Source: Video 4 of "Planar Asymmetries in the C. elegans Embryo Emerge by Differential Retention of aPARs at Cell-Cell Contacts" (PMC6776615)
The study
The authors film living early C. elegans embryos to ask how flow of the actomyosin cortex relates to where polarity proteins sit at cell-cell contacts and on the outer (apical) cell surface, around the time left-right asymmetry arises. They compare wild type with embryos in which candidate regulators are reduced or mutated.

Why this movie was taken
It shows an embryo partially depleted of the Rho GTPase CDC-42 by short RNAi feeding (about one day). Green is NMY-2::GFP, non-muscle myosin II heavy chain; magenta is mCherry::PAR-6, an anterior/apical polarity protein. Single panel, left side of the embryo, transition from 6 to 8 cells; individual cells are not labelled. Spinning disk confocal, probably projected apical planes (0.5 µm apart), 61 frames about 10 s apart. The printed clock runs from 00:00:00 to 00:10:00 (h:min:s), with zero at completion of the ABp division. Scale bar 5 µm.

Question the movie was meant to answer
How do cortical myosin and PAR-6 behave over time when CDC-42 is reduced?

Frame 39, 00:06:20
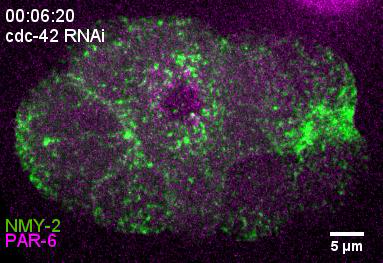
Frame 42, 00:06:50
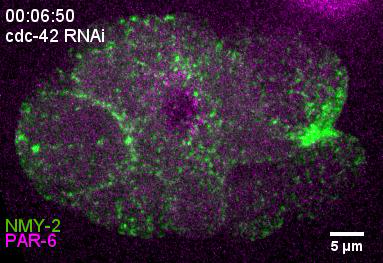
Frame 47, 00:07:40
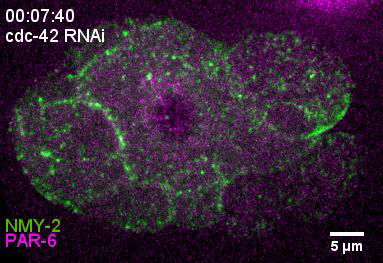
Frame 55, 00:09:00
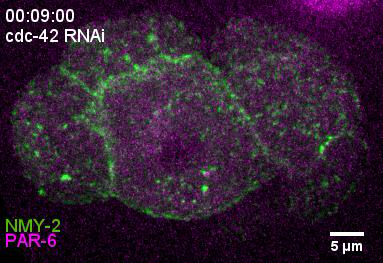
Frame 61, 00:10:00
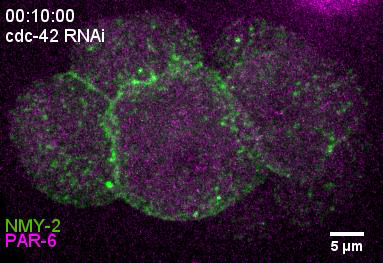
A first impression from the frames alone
A compact PAR-6 patch with adjacent NMY-2 puncta follows ABpl's nucleus and then disappears. Seen: after the weak cap fades, PAR-6 remains in one clustered patch beside the dark nuclear disc. Some puncta carry or adjoin NMY-2, and at 8:10 one spot is bright in both channels. The patch stays on the same side of the nucleus as the disc moves ventrally, looks somewhat elongated at 8:30-8:50, and is nearly gone at 9:00 as the nuclear edge blurs. Inference: this one-sided companion of the nucleus could be a pericentrosomal or vesicular PAR-6 pool, perhaps more visible with CDC-42 reduced, rather than the last of the outer cap. A cap remnant carried along by cell rolling is the main alternative.

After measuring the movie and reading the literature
Late PAR-6 patch, probably the fading surface cap
The small PAR-6 patch beside the nucleus is real in this one embryo, and it is probably the last dorsal part of the ordinary PAR-6 surface cap as that cap breaks up before division, although the film cannot show how deep it lies.

In the early worm embryo, myosin on the outer surface of the cell ABpl forms a ring and PAR-6 collects inside it as a cap. Both disperse as division approaches. In this CDC-42-depleted embryo the cap is weak. The first reader saw a compact PAR-6 patch beside a dark disc, presumably the nucleus, from 7:20 to 9:00, and suggested a pool at a centrosome or in vesicles.

The tests that would decide this, depth, a centrosome marker and a membrane marker, cannot be run on projected two-colour films. What follows is therefore a best reading, from one embryo.

The patch is real. In frames 48-54 it stands 5-9 robust SD above its surroundings and stays dorsal-anterior of the disc in 7 of 7 frames while the disc moves ventrally. Its overlap with NMY-2 is not clearly specific.

It is probably not a new structure. With frames aligned on the disc, PAR-6 forms a broad dorsal crescent from about 4:40, which narrows on the same side into the patch. Caps also break up at this stage in 3 of 5 other movies. In one wild-type embryo the PAR-6 fragments are biased to the anterior; in one cdc-42 RNAi embryo PAR-3 loosens around the disc and stays mainly dorsal. In one gsk-3 embryo, which forms no cap, nothing collects beside the disc. No other movie showed an identical isolated patch.

Several measurements pull the other way. The contrast of the patch drops at about 6:50-7:30 and then recovers. Most of the recovery is dimming of the surroundings, but a simple fading remnant would not predict it. In wild type, PAR-6 is not measurably lower over the disc. The paper places cdc-42 domains posterior of the cell centre at an earlier phase (Fig 2H). Few apical myosin puncta remain over ABpl by 8:30, so the planes may have left the surface. I therefore give the cap-remnant reading about 70%, vesicles 15%, a centrosome 10% and artefact 5%. Why the remnant is one-sided is untested.

The source paper pictures the patch in Fig 1F at 500 seconds without remark, and reports dissipation of PAR-6 and myosin at 400-500 seconds. Its medial PAR-6 measurements stop at 320 seconds (Fig 5F). Zygote work in which CDC-42 loss favours clustered assemblies may explain the grainy look; that is inference. The result is mostly an ordinary late stage of a reported process.

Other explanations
Internalised vesicles from the cap (about 15%): punctate, contrast recovers late, persists when apical NMY-2 is lost; PAR-6 associates with clathrin in the zygote (PMC3335856). No membrane marker and no inward movement shown. | PAR-6 near a centrosome (about 10%): one-sided, contrast rises towards mitosis, gone as the disc blurs; against it, no sustained partner across the disc (opposite octants 0.84-0.92 in frames 48-54, only single-frame specks at 52 and 55), unbroken link to the crescent, and none in the one gsk-3 embryo, which is also a different genotype. A second centrosome could lie outside the imaged planes. | Artefact or noise (about 5%): scaling, loss of the surface from the stack, and channel bleed-through were considered; the patch spans successive frames at 5-9 SD and appears in the paper's own still; no identical frames.

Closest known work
PMC6776615 (source, opened): the same cell, cap and dissipation, and the patch itself in Fig 1F; left over is only the description of its one-sidedness and its non-steady contrast, in one embryo. PMC5563072 (opened, passages): in the zygote PAR-6/PKC-3 exist in clustered PAR-3-linked and diffuse CDC-42-linked assemblies, and CDC-42 depletion favours the former; could explain a grainy remnant, but another stage and no patch beside the nucleus. PMC3335856 (opened, passages): cortical PAR-6 puncta and clathrin association in the zygote; no patch beside the nucleus in the passages read. PMC7755398 (search summary only): PAR-6 and non-centrosomal microtubules in larval epidermis.

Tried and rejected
A sustained second patch across the disc: not found. Spindle axis from green after frame 55: too vague. Patch area before frame 48: unreliable against the broad cap. Absolute integrated excess: too noisy, changes sign with the background chosen. The wild-type and PAR-3 disc tracks jump by several pixels, so their octants are approximate; the PAR-3 disc was located from PAR-3 itself, which makes that ring shape partly circular. Literature searches for PAR-6 at centrosomes or endosomes in early embryos gave no direct match.

